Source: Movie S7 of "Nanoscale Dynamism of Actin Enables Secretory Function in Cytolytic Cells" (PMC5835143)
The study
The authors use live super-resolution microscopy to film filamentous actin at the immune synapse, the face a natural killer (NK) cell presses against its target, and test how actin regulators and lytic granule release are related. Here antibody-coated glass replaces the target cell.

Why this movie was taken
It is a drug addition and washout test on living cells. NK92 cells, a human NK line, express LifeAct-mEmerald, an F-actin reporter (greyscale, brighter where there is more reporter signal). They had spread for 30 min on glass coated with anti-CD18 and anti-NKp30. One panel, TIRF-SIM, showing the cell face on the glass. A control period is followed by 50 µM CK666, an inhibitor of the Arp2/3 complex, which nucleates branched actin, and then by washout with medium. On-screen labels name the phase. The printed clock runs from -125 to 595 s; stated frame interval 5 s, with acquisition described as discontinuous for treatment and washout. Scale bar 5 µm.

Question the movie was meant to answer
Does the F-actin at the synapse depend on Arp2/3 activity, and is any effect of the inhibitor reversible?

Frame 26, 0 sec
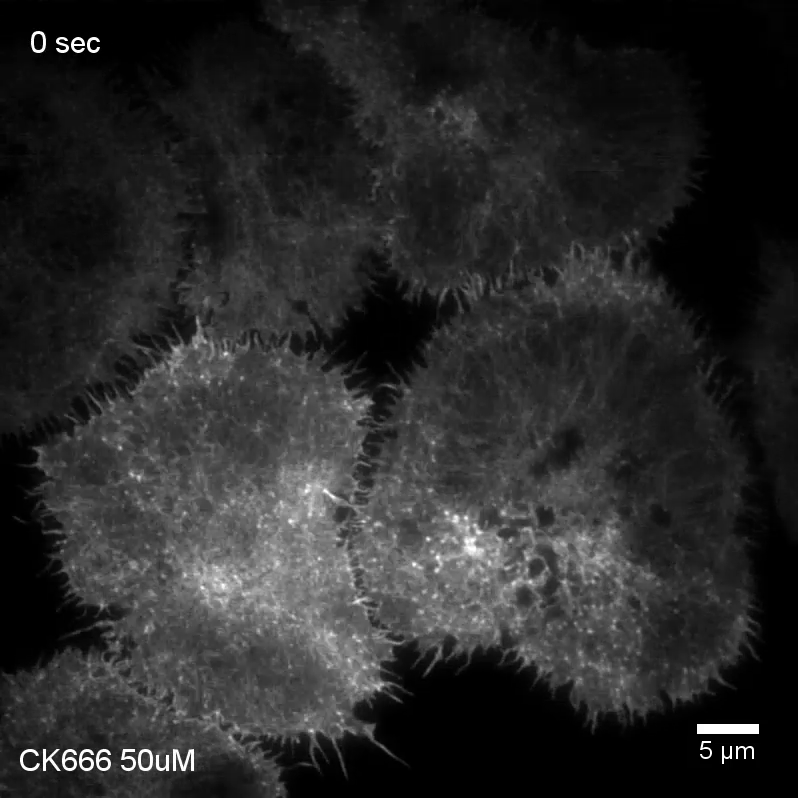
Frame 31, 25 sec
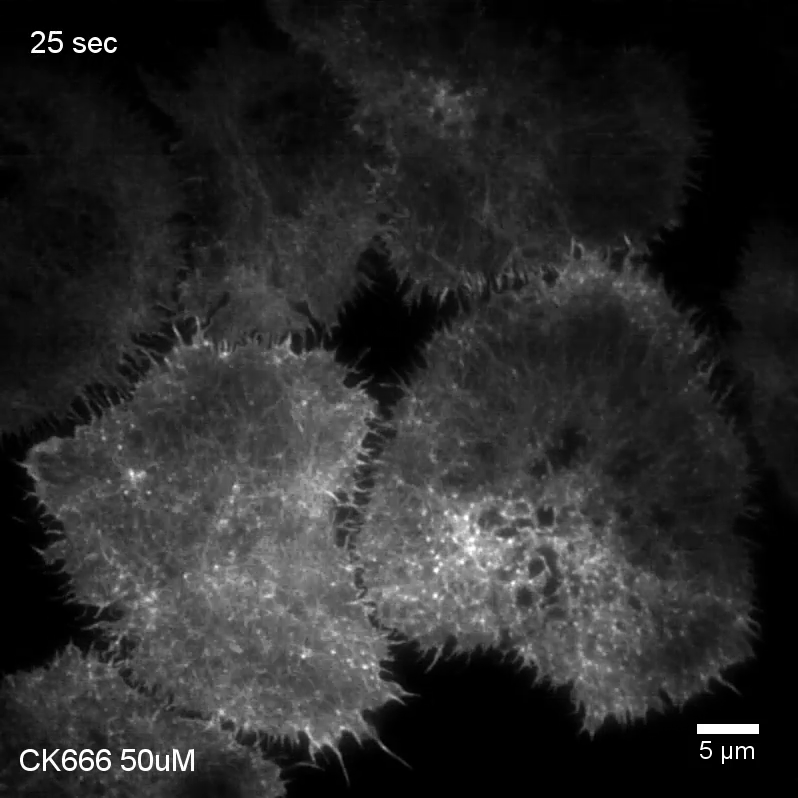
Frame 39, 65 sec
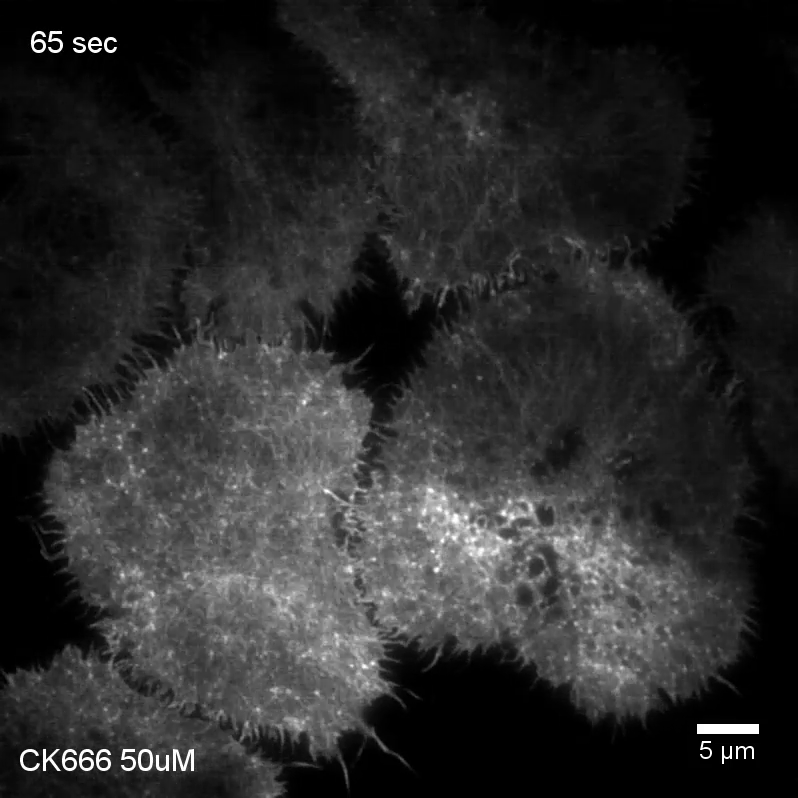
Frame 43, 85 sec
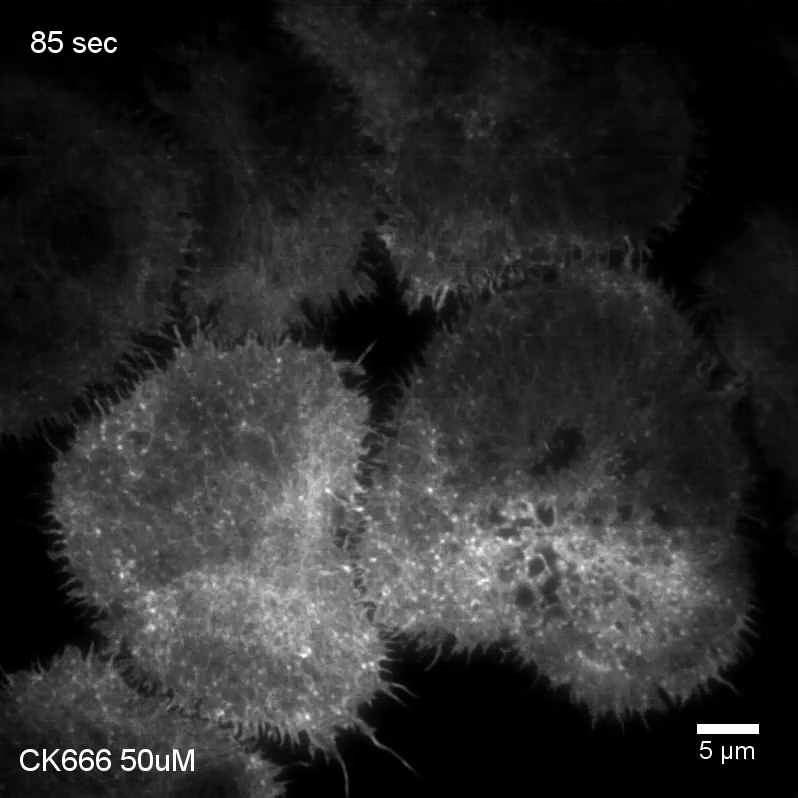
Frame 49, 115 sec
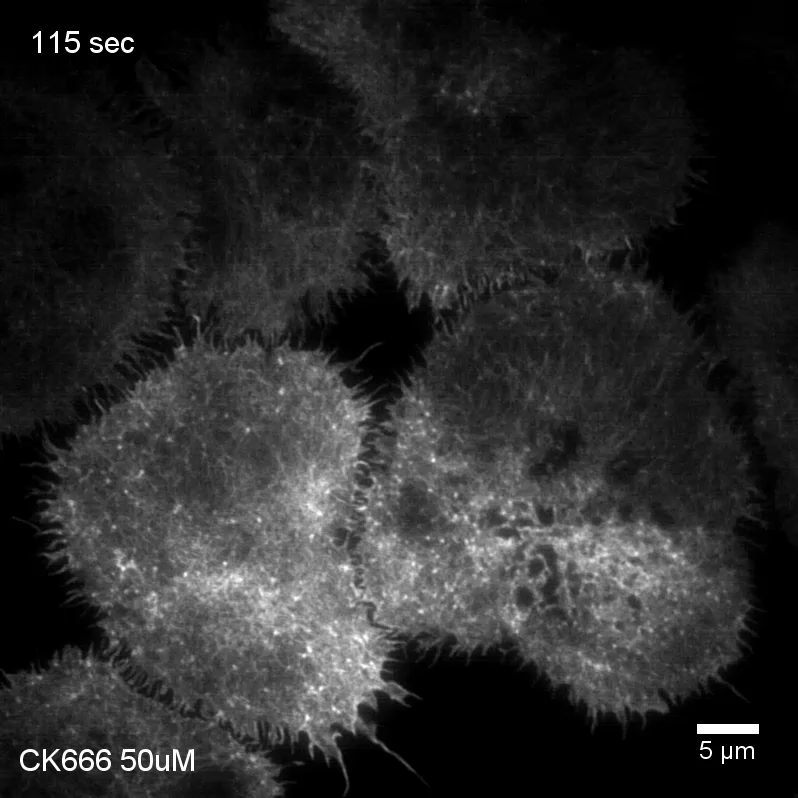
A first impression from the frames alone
A fixed cortical patch pulses about every 40 s while Arp2/3 is inhibited. Frames and note timings: the fibrous patch on this flank is strong at about 35-40 s, 80-85 s, 115 s, 155-160 s, 200 s, 225-235 s and again near 265-270 s. It weakens or spreads between these times, giving intervals of roughly 30-45 s. The notes treated these as separate events and the summary saw no clear period; together they suggest a rhythm. The patch is mostly fine fibrous mesh with an aster late on, so a formin- or myosin-driven pacemaker that does not need full Arp2/3 activity is plausible (inference). Established: in mast cells formin waves persist in CK666 (PMC11378572). Pulsed contraction, with myosin gathering fibres into an aster and then relaxing, would look similar. The period is judged by eye from a 5 s series.

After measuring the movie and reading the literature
Actin patch flickers, but no 40-second beat found
In one immune cell given a drug that blocks branched actin, an edge patch brightens and dims at roughly the same place, but no regular 40-second beat could be measured and other parts of the cell vary as much.

The causal tests this idea needs (formin or myosin inhibition, a Rho sensor, a membrane marker, a second CK666 movie) cannot be run on this material. What can be tested is whether one patch in one cell beats.

Natural killer cells on activating glass keep a dense actin mesh that is steady overall but rearranges locally. During CK666 a fibrous patch near the large neighbour does brighten repeatedly, with an aster-like node later. It is the flank's brightest spot in 30 of 55 drug frames. Its share of cell signal peaks at 35 s, stays high near 85-115 s, and rises again at 200 and 270 s.

A regular 40 s beat was not found. None of five boxes on the flank shows a 30-50 s peak, and the main box is negative there. Fibre and foci measures agree. Two listed times, 155 and 230 s, fall below the local mean, although the seven together nearly fit (p=0.055). The test has limits: in the patch trace itself an added 8% oscillation is found but 5% is missed, and jittered 30-45 s pulses are found in 72% of simulations. So a strong beat is excluded; a weak or uneven one is not.

Nor is the patch exceptional. In cell A, 0 of 11 separate windows pass in drug and 1 of 11 in washout; in the neighbour 2 of 15 pass in each phase. Regions vary as much before drug as early in it, in both cells measured. One other untreated cell fluctuates similarly and one jasplakinolide cell much less, which suggests live actin or membrane dynamics more than imaging noise, but these are single cells with different display scaling.

Measurements that pull the other way: the patch is brighter and about 1.6 times more variable early in CK666 than in its own control, though only at the 60th percentile for its cell; sharpness correlates with the normalised patch signal; and the paper's kymographs after 10 min CK666 look static, so my account applies only to these first minutes. Brightness appears rescaled.

The paper shows the patch without comment in Fig. S4B, where its 45 s panel resembles the movie's clock-0 frame. It describes stochastic local rearrangement and no rhythm in the passages found. The nearest known result, formin waves persisting in CK-666-treated mast cells, is periodic and carries formin markers; this movie has neither. The plain account is irregular actin fluctuation; its cause is untested.

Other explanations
Tests these mechanisms need and that cannot be run here: formin or myosin II inhibition during CK666, a RhoA, formin or myosin marker, and a membrane marker. Probabilities are judgements; contributions may overlap.
1) Formin pacemaker, about 3%. For: formin waves persist in CK-666 in mast cells (PMC11378572). Against: no measured rhythm; paper sees no significant effect of SMIFH2 alone on total actin or architecture.
2) Aperiodic myosin contraction into asters, about 25% as contributor. For: aster-like node from about 200 s. Against: fibre index does not follow intensity (r=-0.04).
3) Contact height or membrane shape in TIRF, about 20% as contributor. For: single channel; paper warns of uneven membrane topography. Against: nothing decisive; low variation in jasplakinolide fits both this and actin change.
4) Focus, reconstruction or display scaling, below 10% as main cause, some contamination likely: cell sharpness correlates with normalised patch signal (r=0.53). Field mean stays 48-52 although Fig. S4C plots a loss of 30-40%, so the movie appears rescaled; ratios were used.
5) Weak, jittered or slower rhythm, about 10%: power is incomplete; 60-90 s autocorrelation 0.07-0.25, p 0.09-0.58 over 5 boxes.

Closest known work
Nearest: PMC11378572 (opened): mast-cell formin waves persist, grow and slow in 50-150 uM CK-666; LifeAct waves lost at higher doses. Same: cortex and drug. Differs: true periodic waves with formin markers, other cell type. Source PMC5835143 (opened): same cell, local stochastic actin change, no patch time course. PMC6917489 (opened): B-cell synapse, CK666 replaces foci by fibres; no patch rhythm in passages read. PMC7710677 (opened): Rho/myosin pulses in U2OS, analogy only, no CK666 hit. PMC5316839 (abstract only): actin stars and asters in HeLa. Left as new: at most an irregular preferred flank site in one cell.

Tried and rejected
Box size and position, period scans, AR(1) noise, same-size windows in two cells, injected regular and jittered pulses, circular shifts of the reader's times, fibre and foci measures, sharpness, drift, saturation, residual maps. A whole-phase SD suggested doubling in CK666 (0.068 against 0.034 and 0.032); matched windows reduced this to an early rise that is ordinary for the cell. First report overstated detection: 5% sines are found in the washout trace but not in the CK666 trace. Script failure, a check, rerun as 33.

